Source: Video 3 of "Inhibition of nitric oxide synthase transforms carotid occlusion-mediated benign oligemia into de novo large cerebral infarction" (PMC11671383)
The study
The authors tie off one common carotid artery in mice (unilateral carotid artery occlusion, UCAO), with or without a single intraperitoneal dose of the nitric oxide synthase inhibitor L-NAME (400 mg/kg), and follow brain blood flow and tissue outcome.

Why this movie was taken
It is part of the laser speckle contrast imaging series that monitored cortical blood flow for 6 h after L-NAME plus right UCAO, under isoflurane. It shows one BALB/c mouse, with both hemispheres in a single view. There is no fluorescent marker: colour is the speckle flow signal (flux). No colour bar is shown; by the usual convention blue is low and red is high flow. The printed clock runs from 0 to 175 s over 176 frames, about 1 s per frame. When 0 s falls within the 6 h is not stated. No scale bar is given, and the paper text does not state the image orientation.

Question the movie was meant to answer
Does the cortical blood flow signal change during these three minutes and, if so, where, when and in what way in each hemisphere?

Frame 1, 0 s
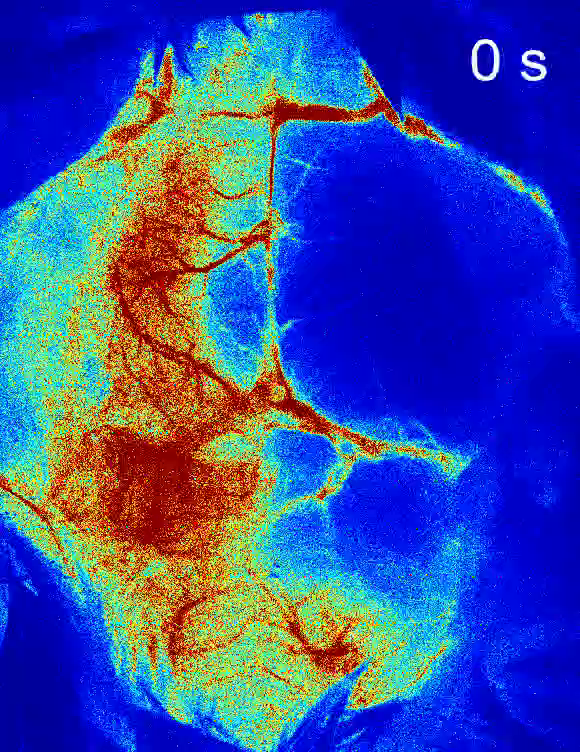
The mouse cortex depends on continuous arterial flow, supplied largely by the two carotids through the circle of Willis. When one carotid is tied, blood must cross through communicating arteries and pial anastomoses, which are known to be sparse in BALB/c mice. Nitric oxide normally relaxes arteriolar smooth muscle and restrains platelets, so L-NAME should make this rerouting harder. The experiment asks whether the flow left after occlusion holds steady or fluctuates, as it might if vessels constrict, clot or respond to a spreading depolarization.

At the clock's start, the two hemispheres are already sharply different. One cortex has almost no flow signal and hardly any visible pial vessels, so it is probably the occluded right side with failed collateral supply. The opposite cortex is perfused, with strong flux in its medial parenchyma and in large surface vessels, probably veins, that converge on the midline sinus. Its flow is uneven, weaker laterally and in a patch beside the midline; one frame cannot say whether that patch is stable or changing. The sinuses still carry blood, even along the border of the dark hemisphere, probably drained mainly from the perfused side. Tissue behind the cortex keeps flow, more strongly on the perfused side, consistent with vertebrobasilar supply. Flux is a relative index, so low signal does not prove zero flow.

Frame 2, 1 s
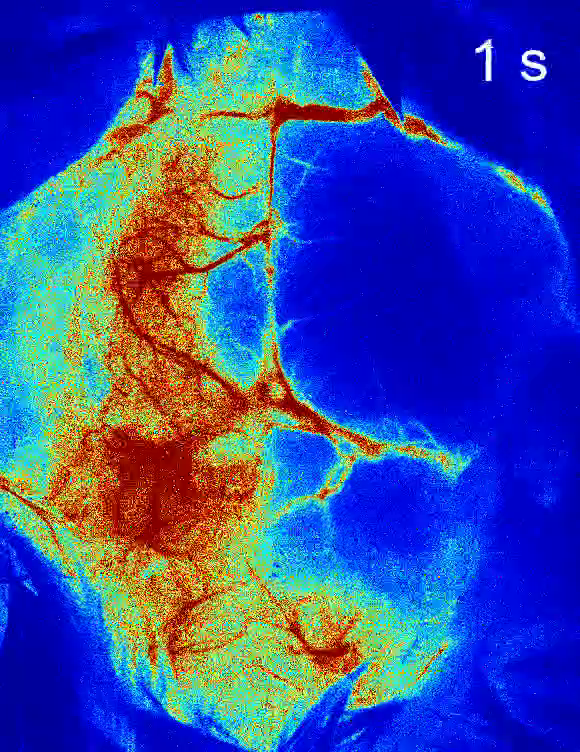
The circulation holds steady over this second. The occluded-side cortex remains almost without flow signal, while the opposite cortex keeps its perfused medial territory, its weaker lateral zone and the low-flow patch beside the midline, with borders in the same places. The large surface vessels and sinuses also keep their course and strong signal, so drainage has not visibly changed.

The tissue behind the perfused cortex likewise keeps its high flux, with no step beyond the speckle flicker expected between neighbouring frames. An anaesthetized mouse's heart beats several times a second and it breathes roughly once, so sampling different phases of those cycles can add jumps that are not perfusion changes. Where flux reaches the top of the scale, small changes would be hidden.

One second is too short to rule out slower events. Arteriolar constriction typically develops over seconds, and in other work spreading depolarizations advance only a few millimetres per minute, so this pair of frames serves mainly as a baseline.

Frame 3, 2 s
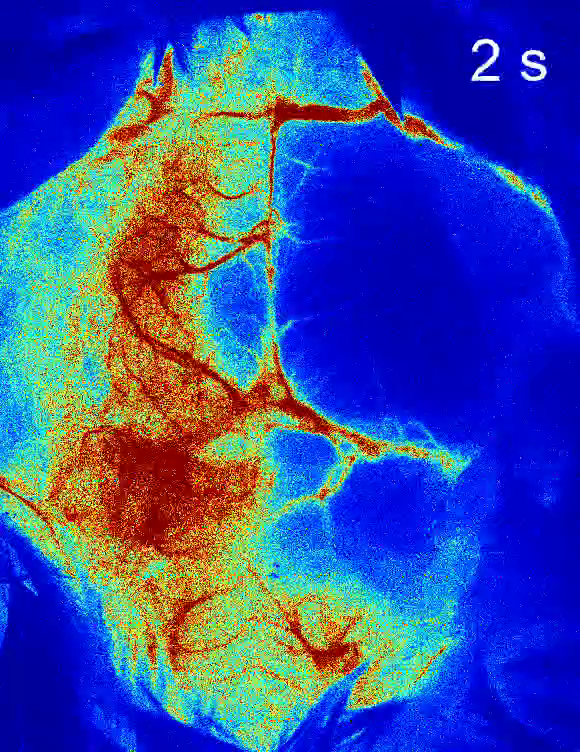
The circulation again shows no clear event. The occluded-side cortex stays almost without flow signal, so no collateral supply has visibly opened. The perfused cortex keeps its strong medial territory, and the low-flow patch beside the midline has neither spread nor filled. The draining veins and sinuses keep their paths and strong flux.

Behind the perfused cortex, the less saturated tissue around the surface vessels loses a few per cent on the colour scale, so those vessels stand out a little more; the brightest tissue does not change. One small step is within speckle flicker and the effect of sampling different phases of heartbeat and breathing. A real fall, from arteriolar constriction or lower arterial pressure for example, should persist and deepen over the coming seconds, whereas sampling variation should reverse.

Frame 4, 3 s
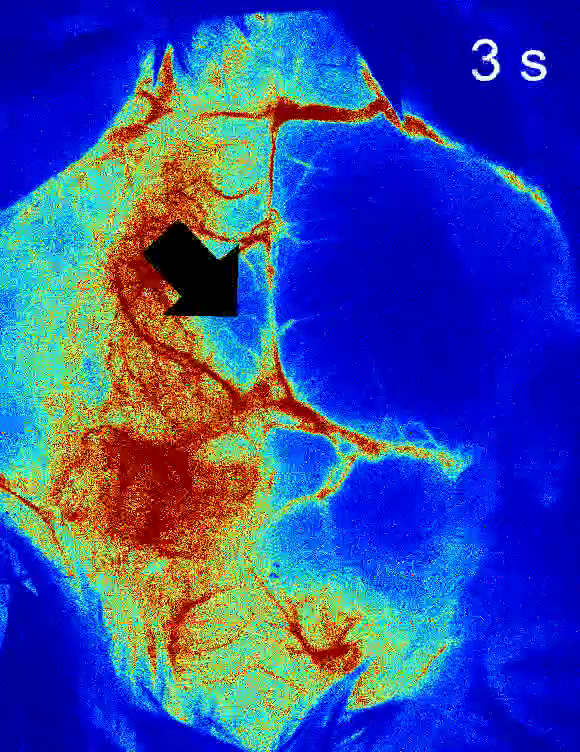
The low-flow patch beside the midline in the perfused cortex now becomes the place to watch, because the authors' arrow points to it. The patch stays poorly perfused, and its uncovered rear lateral edge still sits where it did at 0 s within speckle flicker, with a faint vessel-like line inside. The arrow hides the upper lateral border, so spread there cannot be judged. A patch here could be a focal perfusion deficit near an arterial border zone or the start of a propagating constriction; its later movement should separate these.

The uncovered medial parenchyma and the large veins keep their high flux, so the cortex around the patch has not yet lost supply. Only the less saturated tissue behind the cortex slips slightly again, which may be slow drift or breathing-related sampling. The occluded-side cortex remains almost without flow signal, with no visible collateral rescue.

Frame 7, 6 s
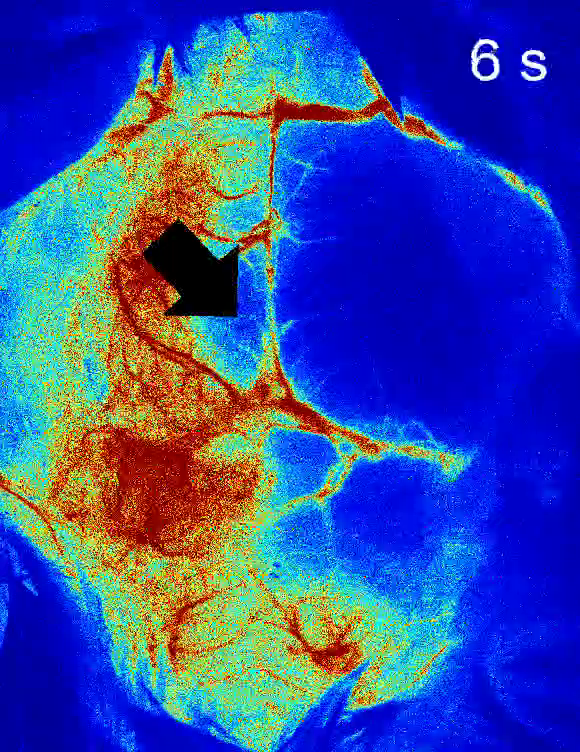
The perfused hemisphere begins to lose tissue flow around the low-flow patch beside the midline. Between 3 and 6 s the cortex just beyond the uncovered rear lateral edge falls by about 13-16% on the colour scale, and the patch's rear part becomes more uniformly low, so the deficit is both deepening and starting to spread. The faint vessel-like line inside is harder to follow. Falling inflow through local arterioles would produce this. A spreading depolarization with vasoconstriction is possible: at the few millimetres per minute known from other work, its front would move only a fraction of a millimetre in 3 s, in keeping with the small shift here.

The saturated core of the tissue behind the cortex does not change over the same seconds, and the medial cortex farther from the patch keeps its flux, so the loss is local. The large draining veins and sinuses keep their strong signal, and the occluded-side cortex remains almost without flow, with no visible collateral recovery.

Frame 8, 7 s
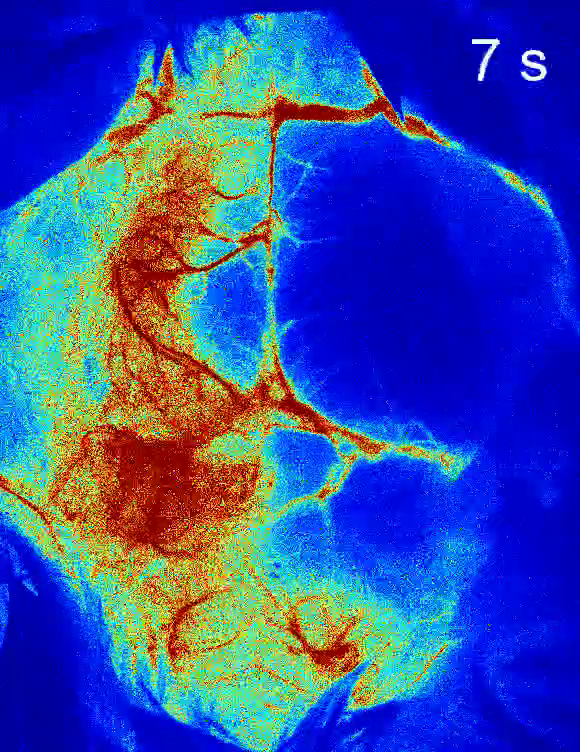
The perfused hemisphere's focal supply deficit beside the midline is spreading sideways, and with the arrow gone its whole extent can be judged. Compared with 2 s, the lateral edge of its main part has moved outward by roughly 5% of the hemisphere's width, and the poorly perfused area is about a quarter larger. The core has also lost a little flux. Low flux reaches forward to a large surface vessel, probably a vein, that keeps strong flow as it runs from the well-perfused medial cortex to the midline sinus. Drainage from that cortex therefore remains open, so the deficit more likely reflects poor arteriolar inflow than a blocked vein.

The lateral side grades through intermediate flux, which may be tissue where arterioles have only begun to narrow. An edge that shifts this far within seconds fits an advancing constriction better than a fixed deficit, although depolarization is not measured.

The tissue behind the cortex shows no matching step from 6 to 7 s, so a sudden general fall in perfusion is not the cause. The occluded-side cortex shows no collateral recovery.

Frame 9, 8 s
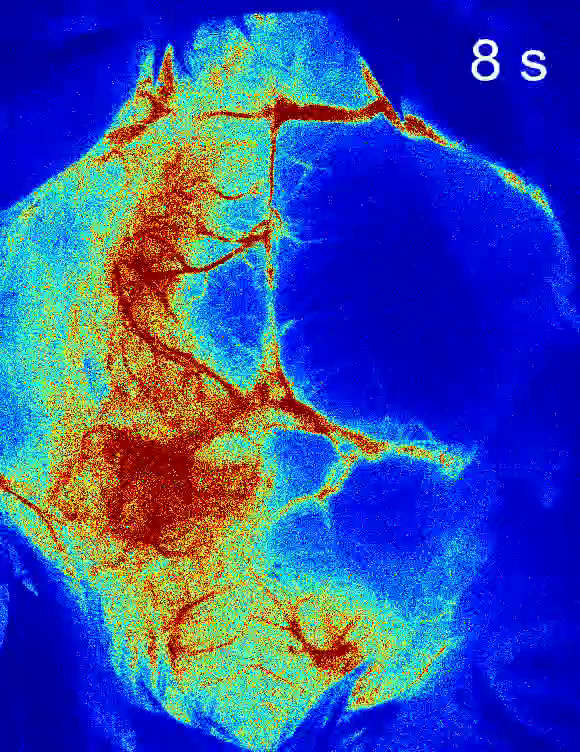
The perfused hemisphere continues to lose supply along the lateral side of the midline deficit. From 7 to 8 s the bordering medial cortex falls by a further 5-7% on the colour scale and the edge moves outward again, while the already poor core hardly changes. Loss concentrated at the margin is what an outward-moving arteriolar constriction would produce, since the core has little flux left to lose. The 7 s frame is more heavily compressed, but the step continues the same direction of change seen since 6 s, so rendering alone is an unlikely explanation.

A fine vessel is now easier to follow at the front lateral margin, running from the large draining vessel toward the patch. It was probably already carrying blood and stands out because the tissue around it has darkened, so I would not call this new recruitment. The lateral cortex looks marginally weaker, within flicker. The draining veins and sinuses keep strong flux, and the occluded-side cortex still shows no collateral recovery.

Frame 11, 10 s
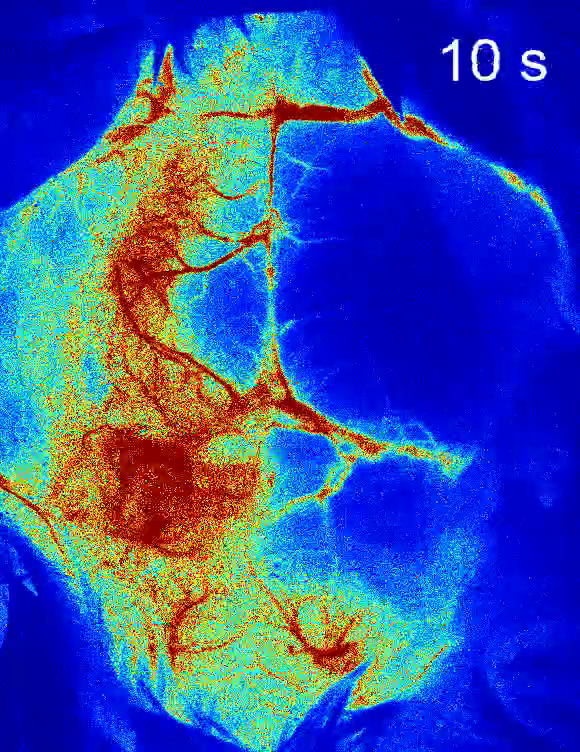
The perfused cortex loses more tissue flow beside the midline deficit, and the deficit has visibly advanced. Over these 2 s the medial cortex bordering the patch falls by about 10-15% on the colour scale, so the fine surface vessels there stand out from paler tissue, and the poorly perfused area grows by about a tenth. The patch's lateral margin sits further into its neighbour, while its core darkens only slightly. The large draining veins keep strong flux, so reduced arteriolar or capillary inflow explains this better than venous blockage, though saturation could hide a modest fall in the veins.

Constriction spreading outward from the patch, with or without a depolarization, fits this steady march. The tissue behind the cortex does not fall over the same 2 s, and the medial cortex nearest to it, farthest from the patch, keeps its flux, which argues against a systemic dip as the cause. The occluded-side cortex shows no collateral recovery.

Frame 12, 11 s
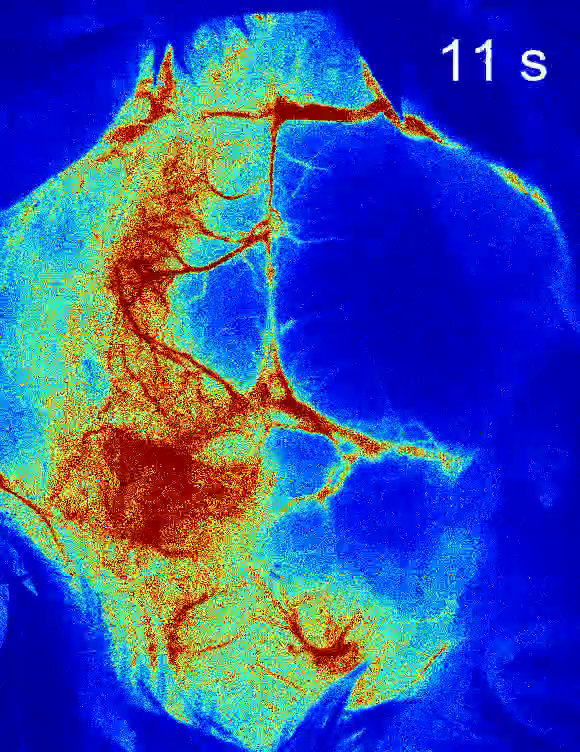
The perfused hemisphere keeps losing flow around the midline deficit, second by second. Since 10 s the bordering medial cortex has fallen by a further 7-10% on the colour scale, the lateral margin has moved outward again and the poorly perfused area has grown by about another tenth. The core is no darker, so the change is still mainly at the advancing edge. The steady direction since 6 s makes speckle flicker an unlikely explanation.

The tissue behind the cortex is unchanged, apart from a straight-edged saturated block at 10 s that was compression. Its steadiness beside a continuing local loss favours arteriolar constriction in and around the patch over a fall in arterial pressure. Fine surface vessels in the affected cortex still stand out from paler parenchyma, which means they carry blood while the tissue they drain is receiving less.

The large veins still drain with strong flux, and the occluded-side cortex shows no collateral recovery.

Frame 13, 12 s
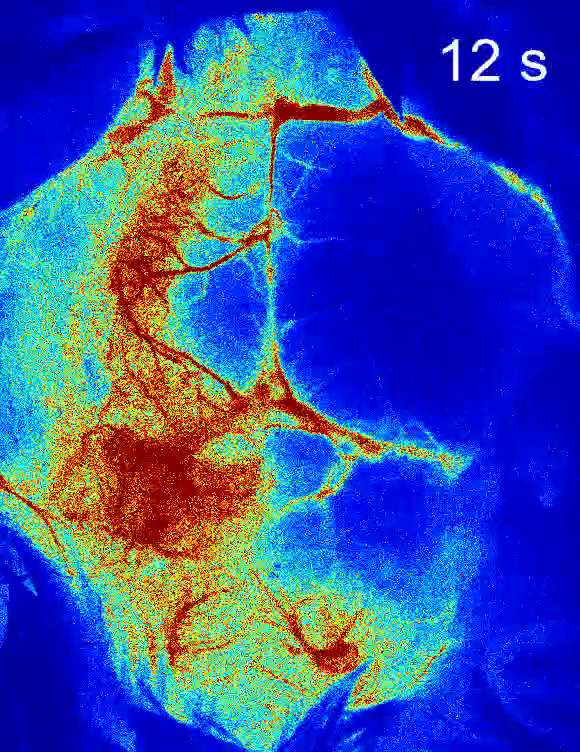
The perfused cortex loses a little more tissue flow where the midline deficit meets the large draining vein at its rear. Beyond that vein, on the side away from the patch, parenchymal flux drops from high toward intermediate, and the vein and its fine tributaries stand out more sharply. The loss seen at 10 s has therefore not recovered and may now reach across the vein. A venous trunk does not bound arteriolar territories, so a constriction front moving through tissue could pass beneath it, as could a depolarization.

The midline sinus beside the patch also carries slightly weaker flux, as expected if less blood drains from the patch, though the large veins stay strong. The patch core looks marginally darker. Compression differs between these frames, so the step needs confirming.

The tissue behind the cortex keeps most of its saturated flux, which argues mildly against a systemic dip. The occluded-side cortex shows no collateral recovery.

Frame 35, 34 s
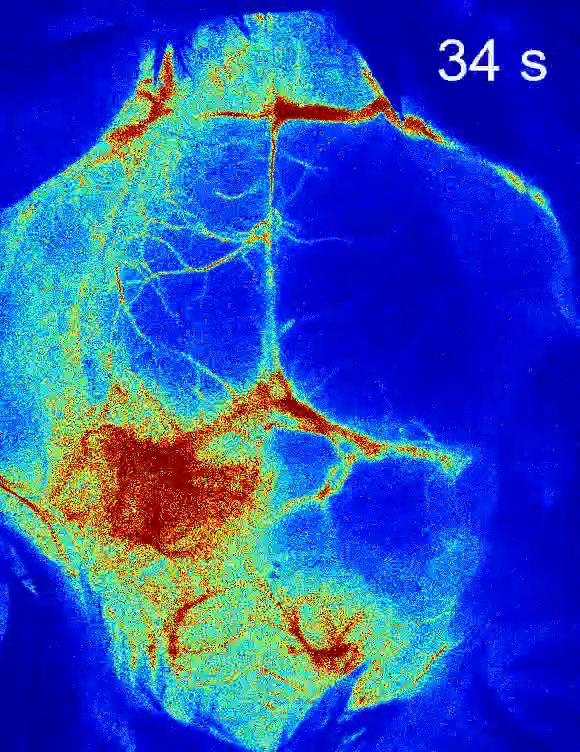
The perfused hemisphere has lost most of the blood supply to its medial cortex. By 34 s the small midline deficit has become a broad low-flow territory, extending sideways through the formerly high-flux strip and forward along the midline. The edge advanced in order, lateral cortex losing flow later than cortex beside the patch, at roughly 3-4 mm/min if the half-cortex is about 5 mm wide; spreading depolarizations travel at 2-4 mm/min (PMC3610342). It is still moving outward between 31 and 34 s.

The veins crossing the territory drain thinner, weaker flow columns. The midline sinus beside the patch falls to a brief minimum at about 24-26 s and then partly returns. A guess is that its flow stalled and reversed as the veins feeding it failed; speckle does not show direction.

The less saturated tissue behind the cortex has slipped by about 15% on the colour scale since 0 s, so a small general change may contribute, but it cannot produce this ordered, near-complete local loss. Spreading depolarization with arteriolar constriction is probable: in mice the early constriction is pronounced, and nitric oxide loss augments it (PMC3610342). Depolarization is not measured, and arterial clotting remains possible. The lateral cortex keeps slightly reduced intermediate flow, and the occluded side shows no rescue.

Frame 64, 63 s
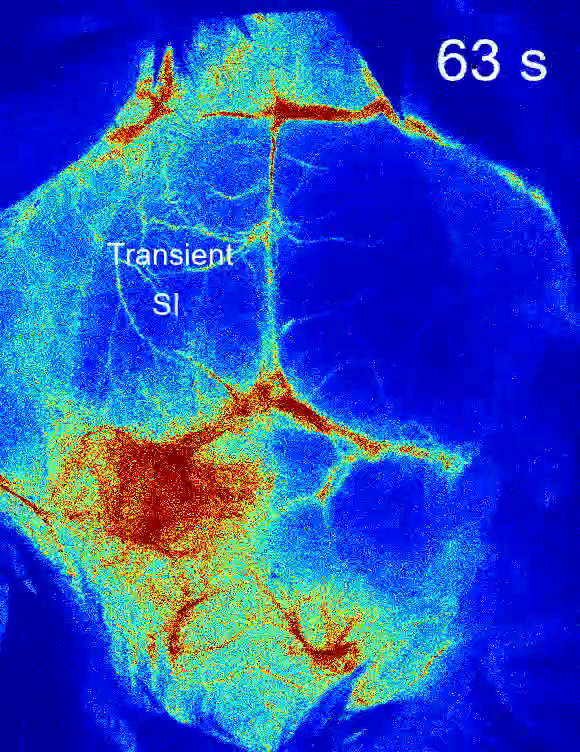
The perfused hemisphere's flow deficit has moved sideways, while tissue at its rear margin begins to regain blood. Since 34 s the low flux has crossed the lateral curving vein into the strip that kept high or intermediate flow, which has lost about half its remaining signal on the colour scale. Behind the deficit, near the venous confluence, intermediate flux reaches forward into formerly dark tissue, and the vein segment there strengthens. The veins further forward carry thinner, weaker flow, as expected while their tissue is still starved.

A moving deficit with partial recovery behind it fits a travelling arteriolar constriction that relaxes, probably driven by spreading depolarization, better than a fixed arterial clot. The authors label it "Transient SI", presumably spreading ischemia; the depolarization itself is not measured here. Most of the core is still poorly perfused.

The saturated core of the tissue behind the cortex stays strong, but saturation hides modest falls, and its less saturated surroundings barely change after 34 s. A general pressure fall therefore does not explain the continued lateral spread. The occluded side shows no rescue.

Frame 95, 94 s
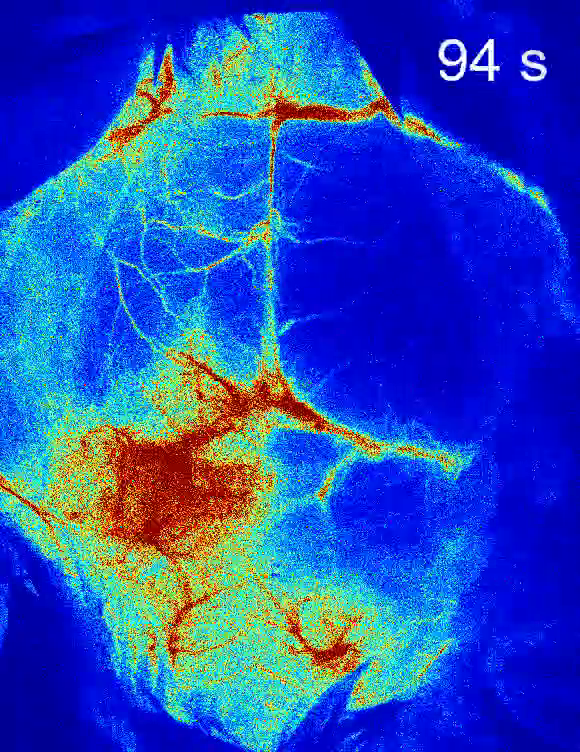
The perfused hemisphere is restoring blood to the rear of its medial cortex, so the constriction there is reversing. The tissue in front of the venous confluence, only at intermediate flux at 63 s, now reaches intermediate to high flux, with a tongue extending forward. The vein draining it has regained a broad, strong flow column. Its tributaries and the veins further forward are also easier to follow, as expected when more blood passes through the capillaries upstream.

Recovery is patchy: the cortex beside the midline and between the forward veins stays poorly perfused, and the lateral cortex has weakened slightly, perhaps as the deficit passes outward. Recovery starting beside the strongly perfused rear tissue suggests that arterioles reopen first where inflow pressure is best, probably from the vertebrobasilar supply. Relaxation behind a travelling depolarization, or a clot dissolving upstream, could contribute, though the moving deficit makes a clot less likely. The occluded side still shows no rescue.

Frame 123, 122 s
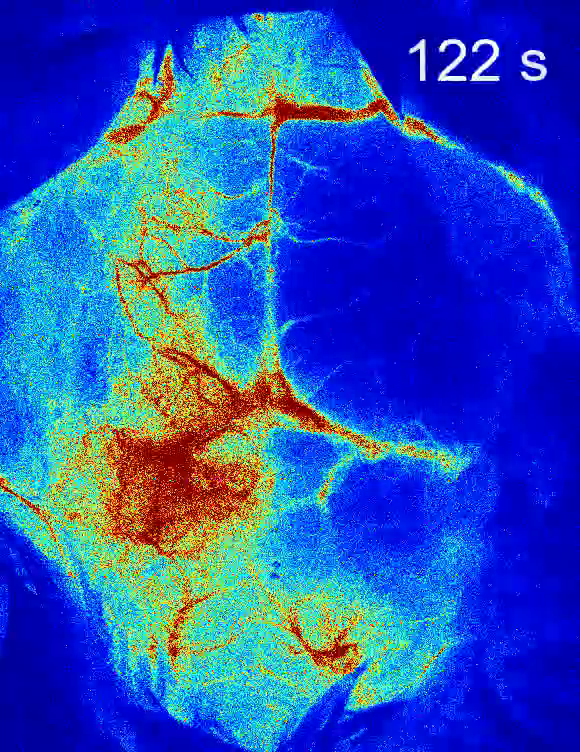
The perfused hemisphere has now restored blood to most of its medial cortex, so the arterioles feeding it have probably relaxed. The recovered zone at 94 s now continues forward as a broad strip of intermediate to high flux across the formerly starved tissue. The veins draining it carry thick, strong flow again, which confirms that blood is passing through the capillaries upstream. Most of this gain was in place by 119 s.

The midline sinus beside the patch weakens to a brief minimum at about 113-117 s, then strengthens, while the veins entering it in front are filling. This mirrors its brief minimum during the loss. A guess is that sinus flow had reversed and now passes through zero again as forward veins regain outflow; speckle does not report direction.

The cortex beside the midline stays poorly perfused, in about the place of the original patch, so it may have a poorer standing supply. The far lateral cortex holds its reduced flow, while the low-flow band just inside it partly refills, as expected if constriction is relaxing from the inside outward.

Tissue behind the cortex shows no rise, so a general pressure recovery is unlikely. The occluded side still shows no rescue.

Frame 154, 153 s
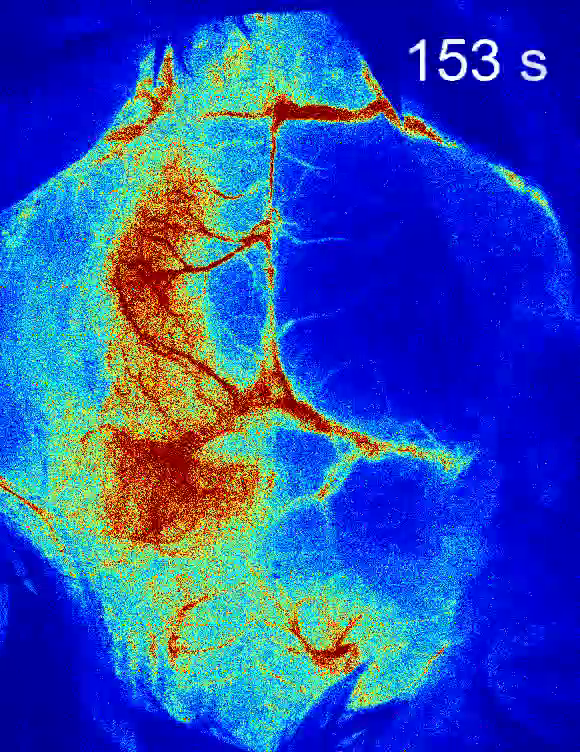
The perfused hemisphere has now restored strong flow along nearly the whole medial cortex, so the constriction there has largely reversed. Parenchyma around the forward vein junction, only intermediate to high at 122 s, now approaches the top of the scale, and its curving vein carries a thick, continuous flow column to the confluence. Most of this gain was complete by 150 s. The front recovered later than the rear but now has the stronger flux, partly because cortex near the confluence has slipped by about 15% on the colour scale since 122 s. That cortex may be giving up some shared inflow as territory in front reopens. The front returns close to its starting level rather than above it, so hyperaemia is not shown, although saturation could hide it.

The midline patch remains poorly perfused, at about its level at 0 s, so it is probably a standing supply deficit; fine vessels inside it are easier to see. The lateral low-flow band partly refills, consistent with the deficit fading as it moves outward. Tissue behind the cortex does not rise and its less saturated parts weaken slightly, arguing against recovered systemic pressure. This reversibility fits transient spreading ischaemia better than a persistent clot. The occluded side still shows no rescue.

